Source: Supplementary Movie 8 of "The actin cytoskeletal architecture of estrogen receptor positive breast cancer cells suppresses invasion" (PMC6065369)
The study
The authors examine how estrogen receptor activity and the actin regulator EVL, an Ena/VASP family protein, relate to actin organisation, cell-edge movement and invasion in human breast cancer cells.

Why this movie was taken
It compares control MCF7 cells (left, "Control") with MCF7 cells overexpressing EVL (right, "EVL OE") when myosin contractility is inhibited. Live cells are filmed by TIRF microscopy, which shows the part of the cell close to the coverslip. Black on a white background is Lifeact, marking F-actin; magenta is MLC-mRuby2, marking myosin light chain. Green in the right-hand inset is the tagged EVL, shown separately. (The figure legend and the movie description disagree on which fluorescent protein is fused to Lifeact.) ROCK inhibitor (Y-27632, 50 µM) is added at 10 min; a blue label names it. One frame was taken every 20 s; the printed clock runs from 0:00:00 to 0:40:48, read as h:mm:ss. Scale bar 10 µm.

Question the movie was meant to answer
How do actin, myosin light chain and the cell edge behave before and after ROCK inhibitor, and does this differ between control and EVL-overexpressing cells?

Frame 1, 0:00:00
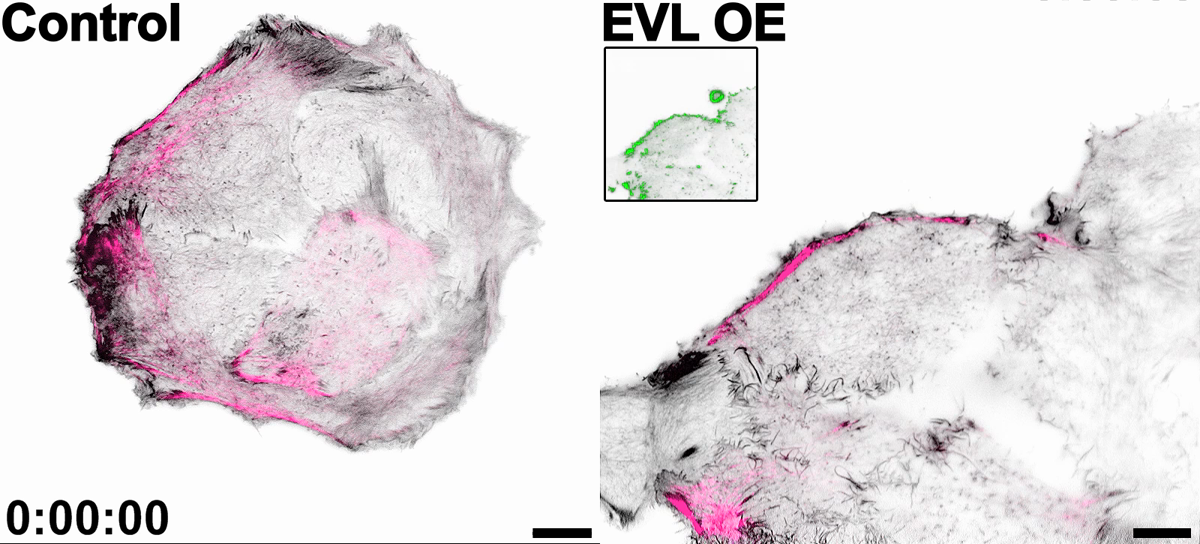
These MCF7 breast cancer cells set the position of their edge by balancing two actin machines. Polymerisation pushes the membrane outward, while myosin II, activated when its light chain is phosphorylated, pulls on bundled filaments anchored at adhesions and cell-cell junctions. ROCK sustains that pull by phosphorylating light chain and inhibiting myosin phosphatase. EVL, like other Ena/VASP proteins, promotes barbed-end elongation, so it could feed protrusion or build the filaments that myosin bundles. Y-27632 at 10 min will test how far each architecture depends on contractility; this frame is the untreated baseline.

The control cells, apparently a small island, are already under contractile organisation: light chain lies along actin bundles following parts of the free margin, and behind a dense actin patch bristling with short, thick bundles. Other stretches have little light chain and a ruffled or spiky fringe, so contractility looks uneven, though uneven MLC-mRuby2 expression could contribute.

In the EVL-overexpressing group, one cell carries a narrow, nearly continuous light-chain cable just inside its smooth, arched free edge, with a thin actin fringe outside it. EVL lines that same margin, placing it where it could supply filaments to the cable. The arched shape suggests tension, but a single frame cannot show force or edge movement.

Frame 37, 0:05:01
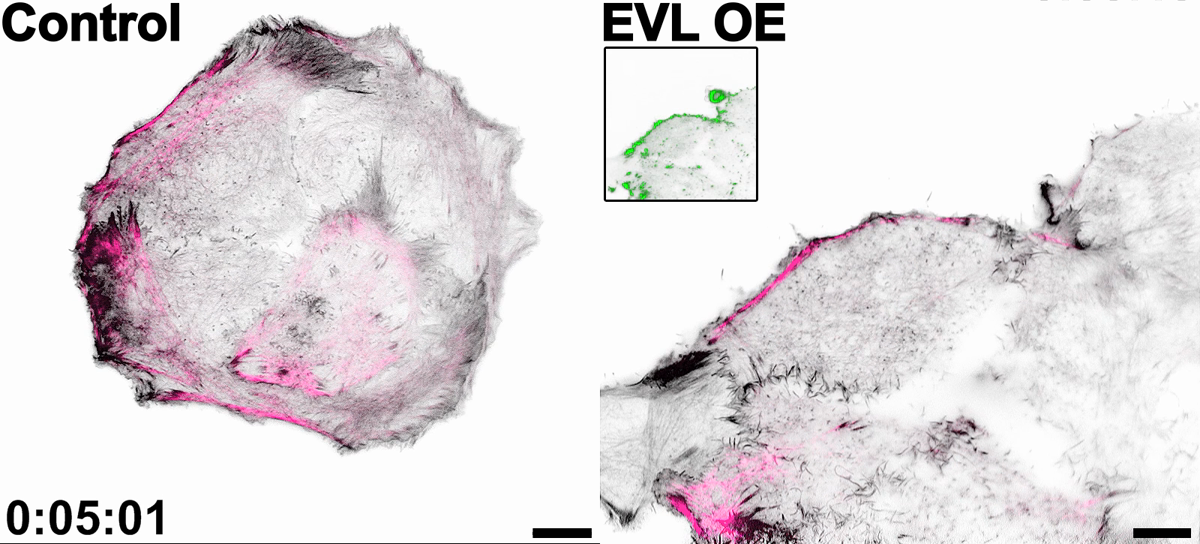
Before any inhibitor, both groups hold their edges nearly in place while actin behind and beyond them keeps turning over, so a stationary margin here probably reflects balanced push and pull rather than an inactive cortex. In the EVL-overexpressing cell, the light-chain cable persists along the arched margin, slightly thinner by 0:05:01. Actin-rich ruffles and spikes extend past it between about 0:01:40 and 0:03:23 but are largely gone by now, without the edge advancing. Polymerisation can therefore still push locally; the cable may limit lasting protrusion, though poor adhesion of these extensions would also explain their loss, and TIRF misses any that lift away.

Myosin is also reorganising: in the lower neighbouring cell, light chain extends inward along a band and dense actin builds beside it, while curved bundles at the cell-cell border keep rearranging.

In the control island, light chain clears from part of the inner cell but remains near its border, where a neighbouring actin fan becomes denser. The outer light-chain bundles persist.

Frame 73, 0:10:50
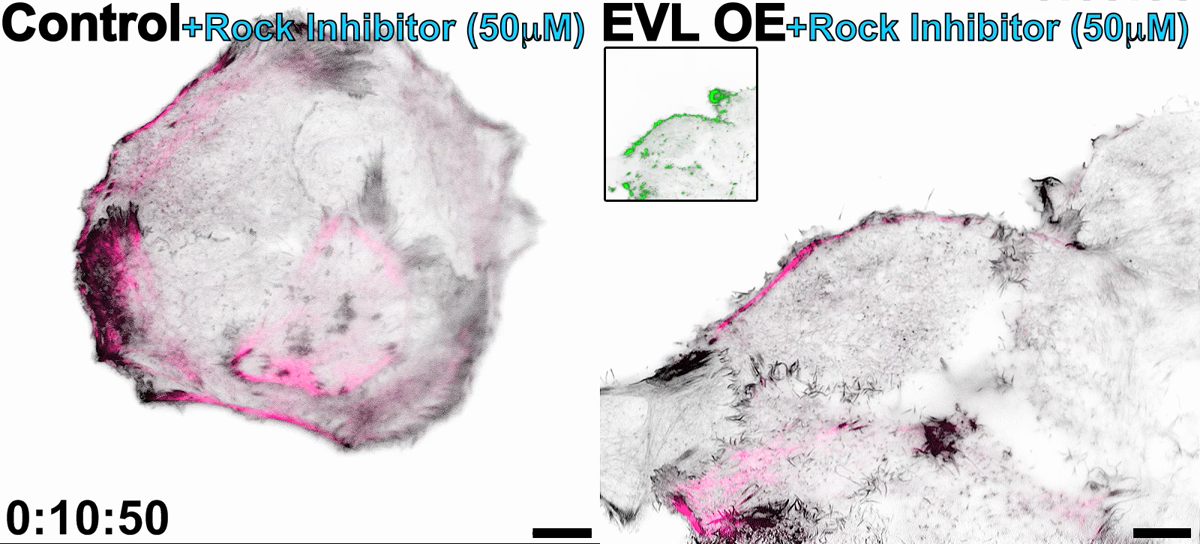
The control island keeps its contractile architecture about 50 s after Y-27632. The drug may still be entering the cells, and light chain already phosphorylated must be dephosphorylated before myosin filaments disassemble. The EVL-overexpressing panel still shows an image taken just before the drug, so its response cannot yet be judged and its changes here belong to the baseline.

In that baseline the EVL-overexpressing cell's margin barely moves and EVL still lines it. The light-chain cable weakens slightly, most toward the cell-cell junction. In the lower neighbouring cell, loose actin clusters condense by about 0:08:22 into a compact patch overlapping light chain, while the light-chain band leading toward it strengthens and lengthens. Myosin pulling along that band could gather the filaments, though new assembly could also build the patch.

In the control island, light chain in the inner cell concentrates along its border, whose rounded apex becomes more angular before the drug, suggesting junctional tension. Actin clusters inside it keep forming and shifting. At 0:10:50 fine actin bundles blur and the strongest light-chain bundles look somewhat brighter, but that panel has drifted out of focus, so neither change can be credited to the drug.

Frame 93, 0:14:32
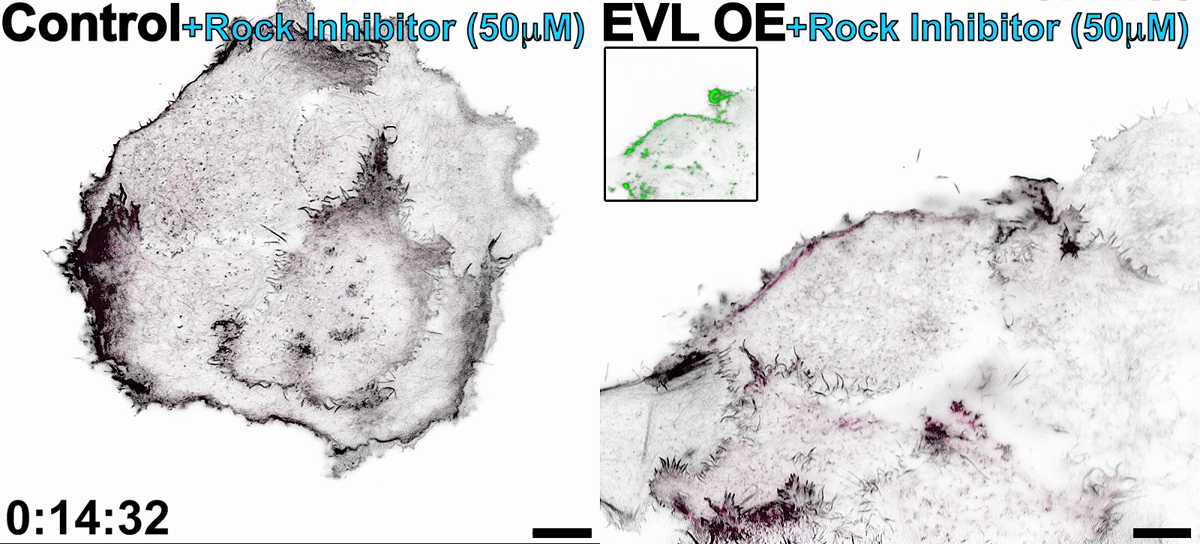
ROCK inhibition now dismantles most of the marginal myosin in both groups, more slowly along the EVL-overexpressing cell's cable than in the control bundles. With phosphatase unopposed, light chain is probably losing phosphate and myosin filaments are coming apart; MLC-mRuby2 reports only their loss from structures. In the control island, light chain has faded in the upper part of the inner cell and along one outer margin by 0:11:31, while the dense patch and lower bundles hold. By the next image, at 0:12:53, all are below a fifth of their earlier contrast. Focus recovers only afterwards, so it cannot explain this loss, though it may reveal many of the actin puncta.

Actin persists without that myosin: the control's outer margin turns ruffled and spiky, two thin stretches of it advance by 1.5-2 µm, and the inner cell's straight, angular border becomes curved and serrated, as if tension were released.

In the EVL-overexpressing group, the lower cell's light-chain band has almost gone by 0:11:31. The cable loses about half its light chain by then and three quarters by 0:14:32. Its arched line barely moves, while ruffling adds a fringe of 1-2 µm along the lower flank. EVL-built bundles may retain myosin longer, but a bundle in the lower cell fades just as gradually, so slower drug action is also possible.

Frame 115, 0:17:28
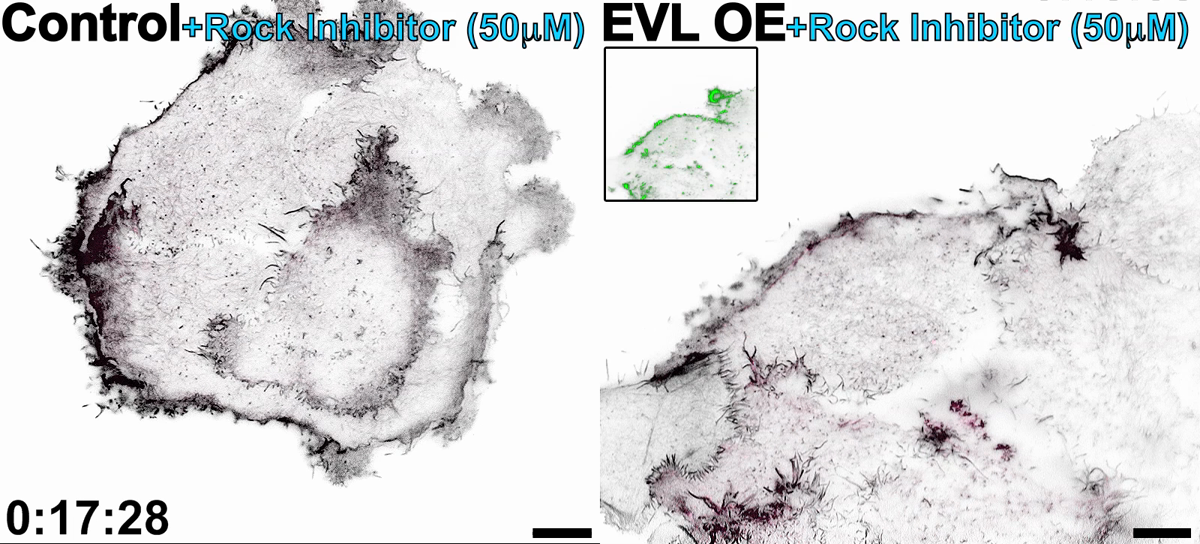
With myosin's restraint reduced, the control island now protrudes in places. Two broad actin lobes spread from its thin outer margin, each by about 3 µm, with a cleft between them. Ruffles beyond the dense patch also push out, by a few micrometres at their furthest, while much of the rest moves little. Arp2/3-driven branching, as in other lamellipodia, probably powers the lobes. Inside the island, actin clusters disperse, and a pale zone opens between the inner cell and the outer rim, perhaps from relaxation or lost close contact with the coverslip.

The EVL-overexpressing cell loses most of what remained of its cable, from about a quarter of the pre-drug light chain to about a tenth, yet actin persists along the same arched line. Ruffles multiply outside it and thicken the fringe on its lower flank to about 3 µm, without lasting advance at the apex. Crosslinked bundles or adhesions may hold this edge with little myosin, though slow relaxation is also possible.

Compact patches in the lower cell still hold light chain as the cable loses it. That cell also carries EVL clusters, including at the central patch, so the patches neither rule EVL in nor out; local myosin stability or another kinase could also preserve them.

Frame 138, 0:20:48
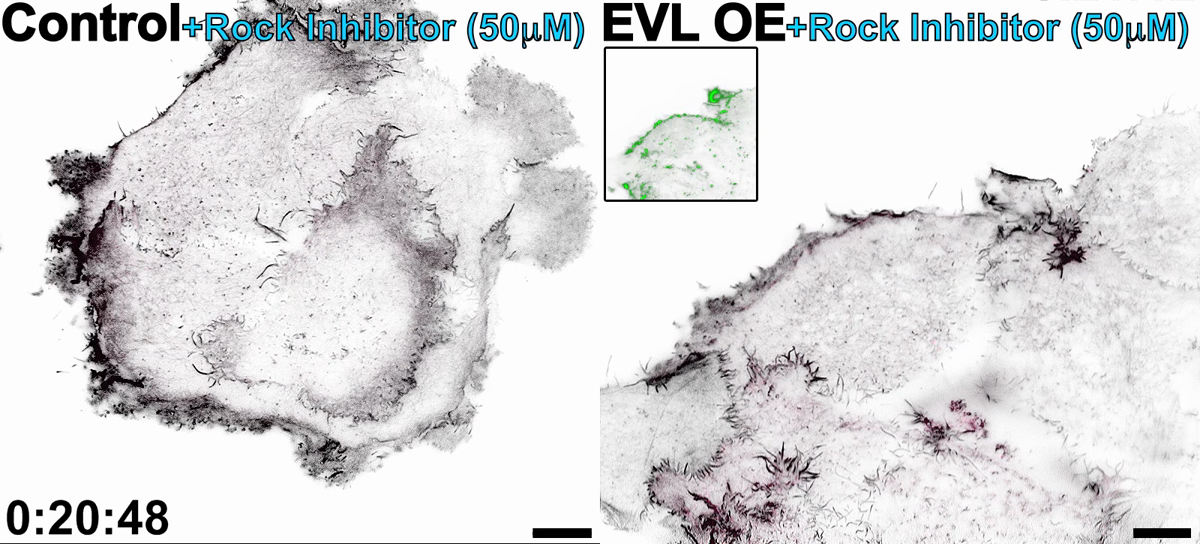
With ROCK still inhibited, protrusion in the control island is now sustained and has spread along more of the margin. The two actin lobes keep advancing steadily, by about 3 µm along most of their fronts and up to 5 µm in places in just over 3 min, and the cleft between them narrows. Outside the dense patch, where contractile bundles had been prominent, the ruffles already pushing out grow into broad actin-rich lobes, while light chain in the patch fades further. The lower margin now advances too, by 1.5-2.5 µm. Protrusion following myosin loss fits release of a local brake on assembly, probably by branched actin networks, although relief from membrane tension could also contribute. Within the island, a compact actin cluster opens into a looser ring of curved bundles.

The EVL-overexpressing cell still holds its arched margin almost in place, and EVL still lines it. Little light chain remains there, while ruffles flicker along its lower flank without widening the fringe. Active myosin alone is therefore unlikely to hold this edge; EVL-dependent bundles or adhesions are candidates. Light chain in the lower cell's remaining patches weakens only slightly.

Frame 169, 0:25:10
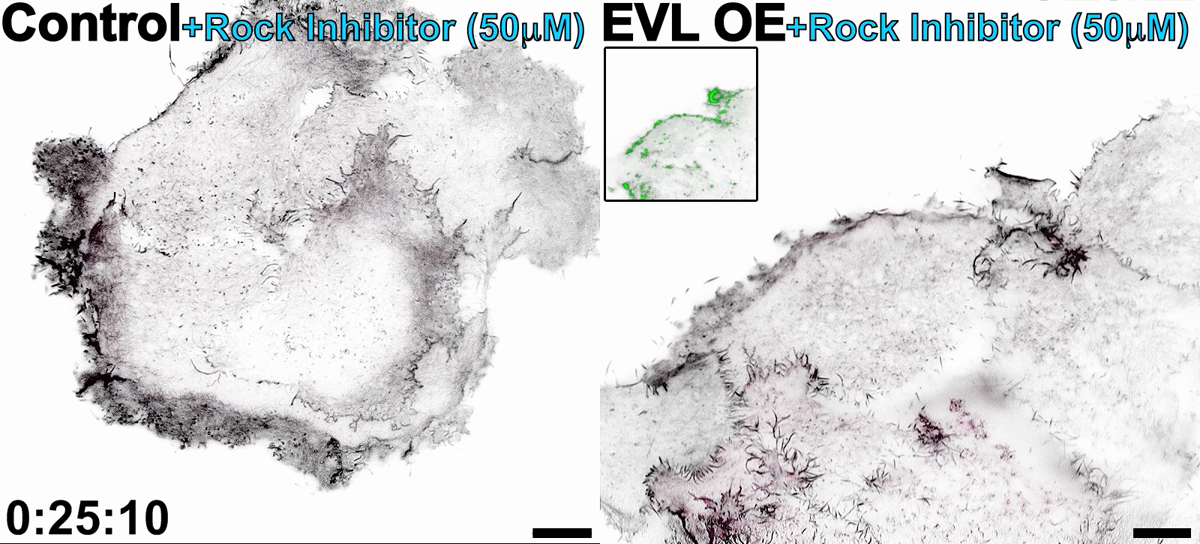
Protrusion in the control island is merging from separate lobes into broader fronts, consistent with actin assembly that keeps running once ROCK-driven contraction is low. The two thin lobes close the cleft between them by about 0:23:28 and leave an actin-dense seam, which could be a new contact between cells or ruffles meeting within one cell. Along the lower margin, patchy ruffles fill out into a nearly continuous actin band that advances roughly 2-3 µm, and the lobes outside the dense patch extend similarly. Light chain in that patch keeps fading, and the ring of curved bundles inside the island largely disperses, so old contractile structures may be releasing actin for reuse.

The EVL-overexpressing cell still holds its EVL-lined arch, with only a modest ruffling fringe along its lower flank. Its neighbours' compact actin clusters loosen into scattered curved bundles, one beside the cell-cell junction, while some light chain lingers. These bundles thus appear to outlast their clustering, which fits weaker myosin-driven gathering, though crosslinker turnover could contribute.

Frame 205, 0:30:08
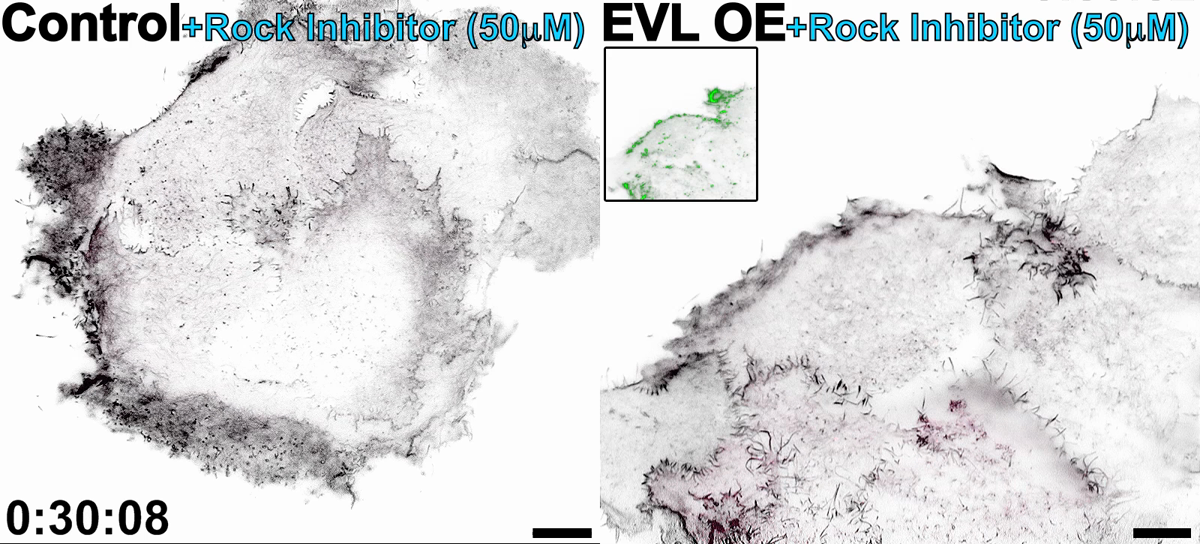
ROCK inhibition has made protrusion in the control island easier but not uniformly stable. Along the lower margin, the ruffled band spreads into a broad, more even actin sheet studded with puncta, gaining roughly 3 µm, mostly by about 0:28:30. The upper lobe beyond the dense patch also extends, but its lower neighbour breaks into thick strands and gaps. New actin may not be securing enough adhesion there to hold the membrane down, though it could also be lifting out of TIRF range.

Inside the island, a separate group of bundles near the inner cell's border, already splaying at 0:25:10, grows into a widening rosette of short, roughly radial filaments with little light chain nearby, while the last of the earlier ring disappears. Such clustering therefore need not depend on strong myosin pulling; local nucleation or crosslinking could produce it.

The EVL-overexpressing cell keeps its EVL-lined arch, but ruffles outside it broaden along the flank and toward the apex, so its edge is restrained rather than inert. Neighbouring actin clusters spread further along cell borders, and the central light-chain patch becomes more diffuse, while the lower one lingers.

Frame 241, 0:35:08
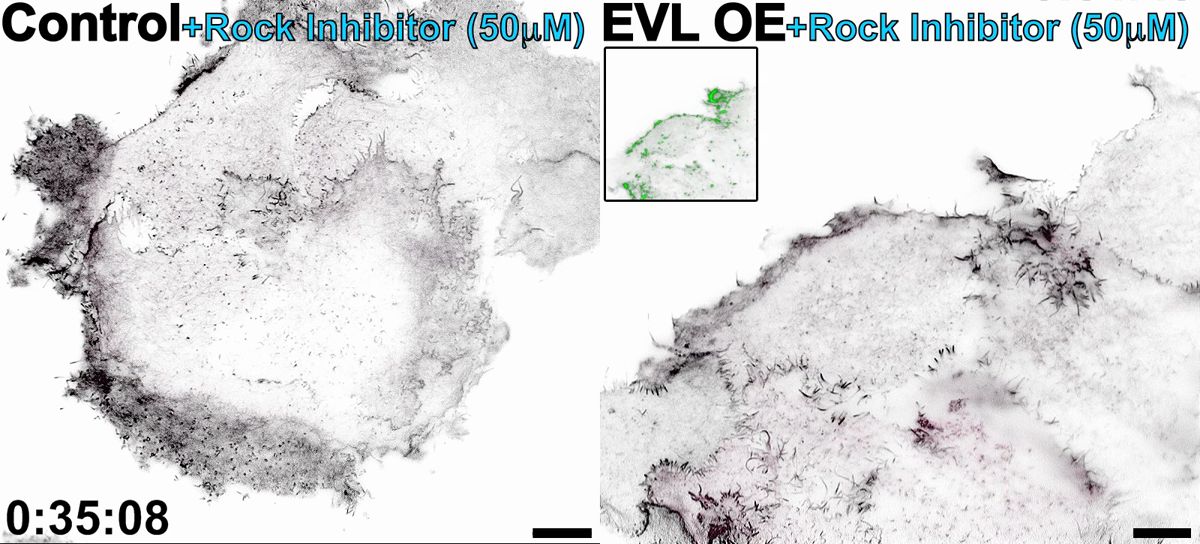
The control island's protrusions are now maturing more than expanding, suggesting that assembly and adhesion are catching up with the earlier burst. The lower actin sheet still gains about 2 µm, more in places, and the upper lobe also extends slightly. The torn lobe beside it loses its thick strands and becomes a more even, punctate sheet, though gaps remain. At the corner, a stout actin bundle projects until about 0:33:29, then shortens into a compact cluster, perhaps through disassembly or folding. On the opposite flank, a small pointed ruffle rounds up while the margin as a whole gains nothing, so protrusion remains local. Faint light chain remains among fine filaments just inside the outer margin, so myosin loss is incomplete.

The EVL-overexpressing cell still holds its EVL-lined arch, with its ruffles settling into a narrow fringe. Beside the junction, the actin bundles splay into a rosette. The neighbour's central light-chain patch partly regathers with dense actin by 0:33:29, so its earlier dispersal was not steady decline; residual myosin or another light-chain kinase could contribute.

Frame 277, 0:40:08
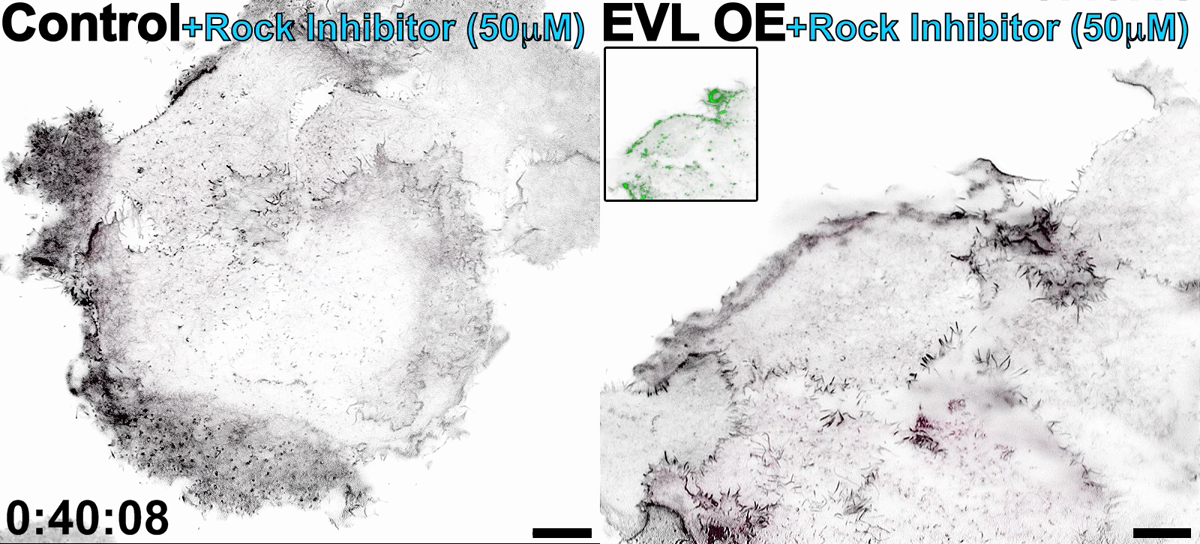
The control island's lower sheet is still advancing, by another 2 µm or so, showing that actin assembly there continues to outpace loss half an hour after ROCK inhibition, while other fronts remodel with little gain. The sheet stays broad and full of actin puncta. At its corner, a ruffle curls into a small loop by 0:38:28, perhaps because it adheres poorly. The torn lobe still shifts between sheet and dense strands. Inside, actin bundles regather by about 0:37:30, then scatter again, while faint light chain persists among fine filaments behind the outer margin.

The EVL-overexpressing cell still holds its arch, but its ruffling picks up again, swelling along the flank by about 0:37:10. From about 0:38:28, a faint, blurred actin veil extends several micrometres beyond the apex, probably a ruffle lifted off the coverslip. The cell can therefore still push membrane outward, and poor anchorage of new protrusions may help keep the basal edge in place.

The neighbour's light-chain patch loosens, then regathers with dense actin by 0:37:30, again suggesting residual contractility, while short bundles multiply beside it.

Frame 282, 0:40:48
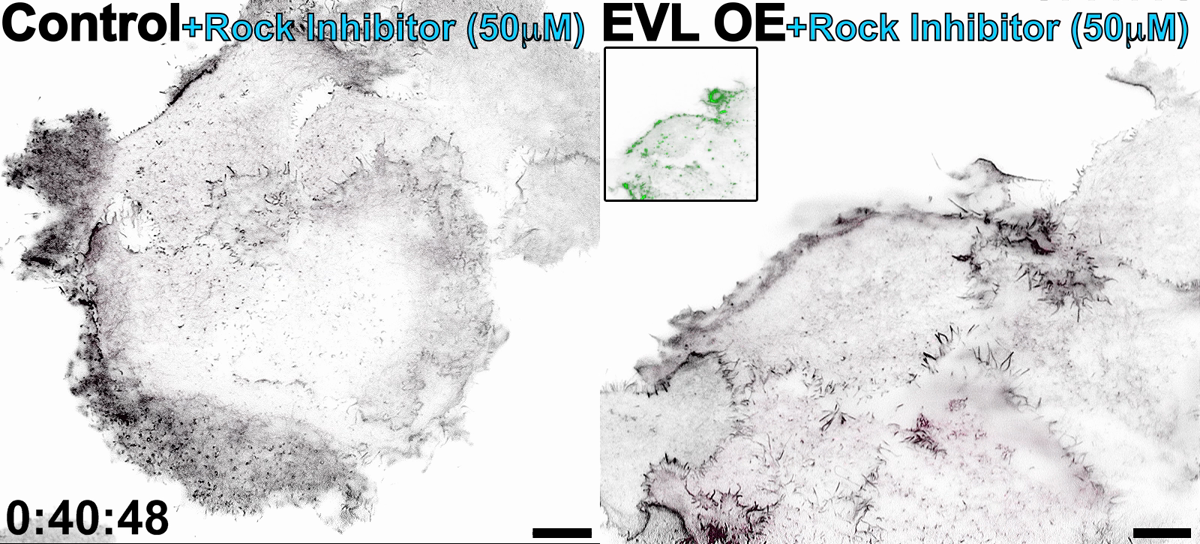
Both groups end the recording under ROCK inhibition with actin still turning over but the edges barely moving in these last 40 s, too short a time to show that the control's slow spread has stopped. In the control island, the small looped ruffle at the corner largely fills with actin by 0:40:48, so it seems at least partly to be rejoining the basal sheet. Faint light chain persists behind the outer margin.

The EVL-overexpressing cell keeps its EVL-lined arch and the faint veil beyond it, while light chain lingers in its neighbour's patches. The EVL signal has dimmed to less than half along the arch and in the neighbour alike, so bleaching is a likely cause, though some EVL may have left.

Over the whole movie, both groups lost most of their marginal myosin organisation, yet only the control clearly turned that loss into large, lasting protrusions. EVL-dependent bundles or adhesions could therefore hold an edge with little active myosin. With one field per condition, however, different starting shape, adhesion or neighbours could also explain the contrast.

